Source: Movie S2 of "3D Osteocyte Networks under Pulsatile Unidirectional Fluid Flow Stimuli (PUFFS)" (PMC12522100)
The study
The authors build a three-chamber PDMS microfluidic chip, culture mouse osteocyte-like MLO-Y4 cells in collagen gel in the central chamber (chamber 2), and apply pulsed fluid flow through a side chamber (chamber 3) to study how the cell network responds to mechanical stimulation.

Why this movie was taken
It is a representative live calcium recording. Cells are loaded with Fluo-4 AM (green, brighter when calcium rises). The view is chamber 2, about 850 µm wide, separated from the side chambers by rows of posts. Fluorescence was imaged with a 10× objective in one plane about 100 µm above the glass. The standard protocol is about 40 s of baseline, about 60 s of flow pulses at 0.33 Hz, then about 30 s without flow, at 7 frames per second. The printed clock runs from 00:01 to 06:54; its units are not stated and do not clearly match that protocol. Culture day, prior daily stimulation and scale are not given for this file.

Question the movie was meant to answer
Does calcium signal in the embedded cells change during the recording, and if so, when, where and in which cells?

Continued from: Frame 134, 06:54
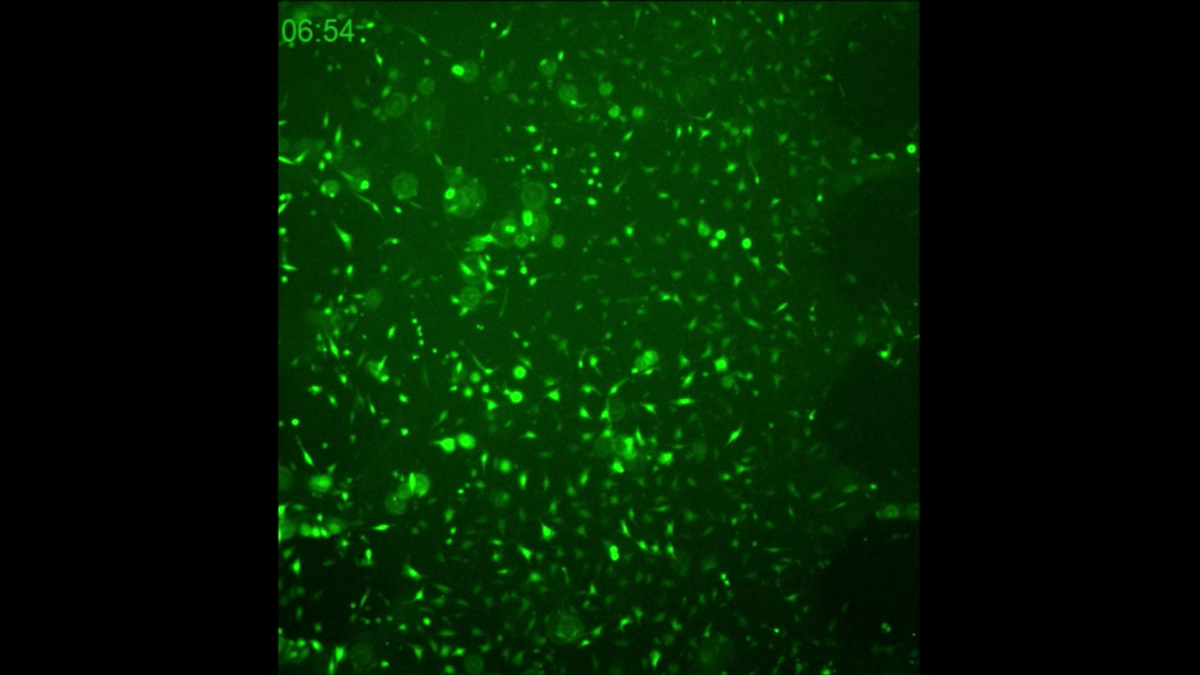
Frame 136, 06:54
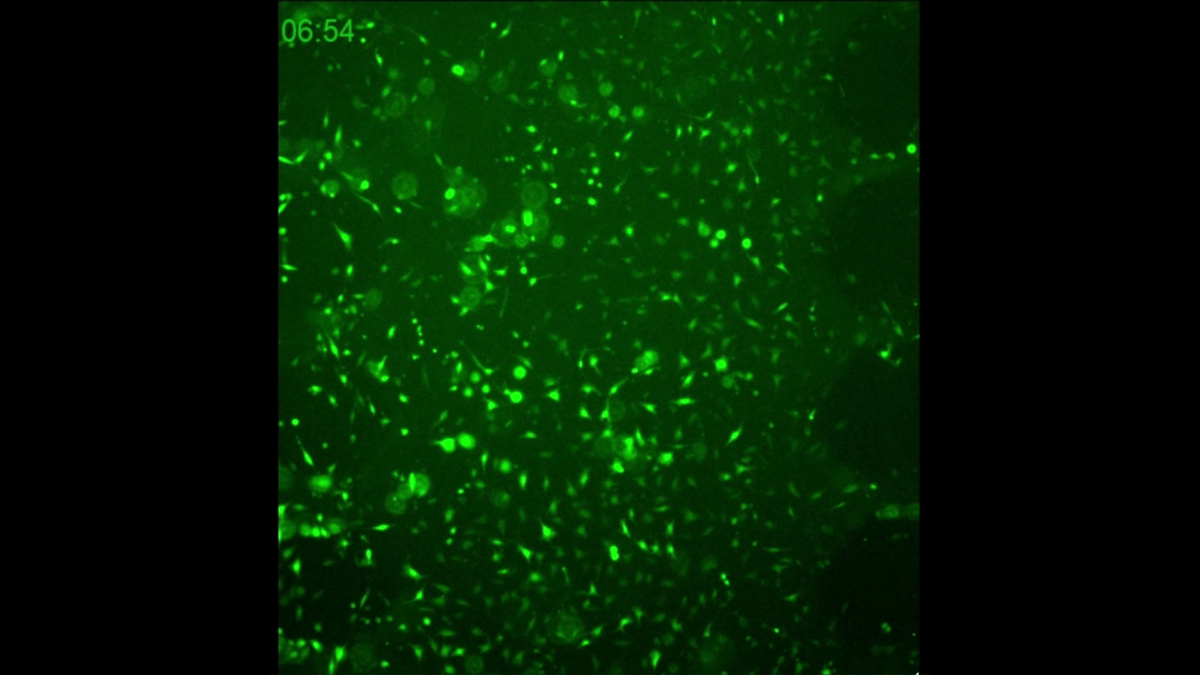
The osteocyte-like cells show no further change in Fluo-4 signal. The elongated cell above the lower-middle cluster, the clustered cells it reaches toward and the spindle cells around them keep their brightness, outlines and positions, and the picture is probably the same recorded moment held on screen.

In this final state, the typical focused cell is within about a tenth of its starting signal after having been about three times brighter, so calcium has probably returned near its resting level in most cells. Individual cells vary: about a quarter stay roughly 50% or more above where they began and another quarter fall about 25% or more below. Sharper focus than at the start would make cells look brighter, while bleaching and dye loss would make them dimmer, so an exact return to resting calcium cannot be claimed.

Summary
MLO-Y4 osteocyte-like cells in collagen should sense flow as drag and strain on their bodies and processes. In other work, Piezo1 contributes much of their flow-evoked calcium rise [PMC6779475], and osteocyte oscillations under load depend on outside calcium, ATP and internal stores [PMC5859015]. Here Fluo-4 signal was steady from 00:01 to 00:46. By 01:21 parts of the gel had strained toward the sparser posts and a scattered minority of cells had brightened. At 01:55 cells beside the sparser posts more than doubled their signal, the middle followed, and cells at the denser posts rose last, so that by 02:16 the typical focused cell was about three times its starting level. The signal then fell, first beside the sparser posts and then everywhere, steeply at first and more slowly after 05:07. By 06:54 it was within about 15% of its start in every part of the gel. This is best read as a network-wide calcium rise and recovery crossing the gel from one side. Long still stretches are probably held pictures and say little about signalling.

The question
Yes, Fluo-4 signal changes in most cells. Nearly nine in ten of the focused, unsaturated cells rise by more than half, mainly between 01:21 and 02:16, in order from the sparser to the denser posts, and recover by about 06:54. Comparing 00:46, the two 01:55 pictures, 02:16, 03:37 and 06:54 shows this best. Focus improved somewhat as haze fell, but apparent cell size changed by only about a tenth, and the brightness later recovered while sharpness stayed, so refocusing alone does not explain the rise. Bleaching or dye loss probably contributes to the fall: between 02:16 and the end the cells lost about two thirds of their signal and the haze about a third. Flow timing is not shown, so the response cannot be firmly tied to it, and sparse clock readings would miss spikes at the pulse rate.

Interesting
First, the response crossed the gel from the sparser side and faded there first. If that side faces the flow chamber, this matches a later chip of the same design, in which activity under pulsed flow fell with distance from the flow chamber [PMC13080768]. I am confident of the order but unsure whether it follows fluid and strain spreading inward or cells recruiting each other. Blocking ATP receptors or connexin 43 while logging flow would separate them.

Second, the gel strained unevenly just before the rise: some cells near the sparser posts moved by half to one cell width while most elsewhere barely moved. The same group's softer collagen deforms markedly under these pulses [PMC13080768]. Cells may therefore receive different mechanical doses; embedded beads imaged in depth with a calcium-insensitive dye could map strain against response.

Third, haze fell in the same steps and from the same side as the cells brightened. Fluid may have washed out dye outside cells, which would show that it penetrates the matrix, or the plane may have shifted slightly. A few single cells also changed late on their own, including a soft disc that brightened at 05:07 and faded by 05:48, perhaps a late transient. Confocal stacks, an inert tracer and a final ATP or ionophore challenge could test these.

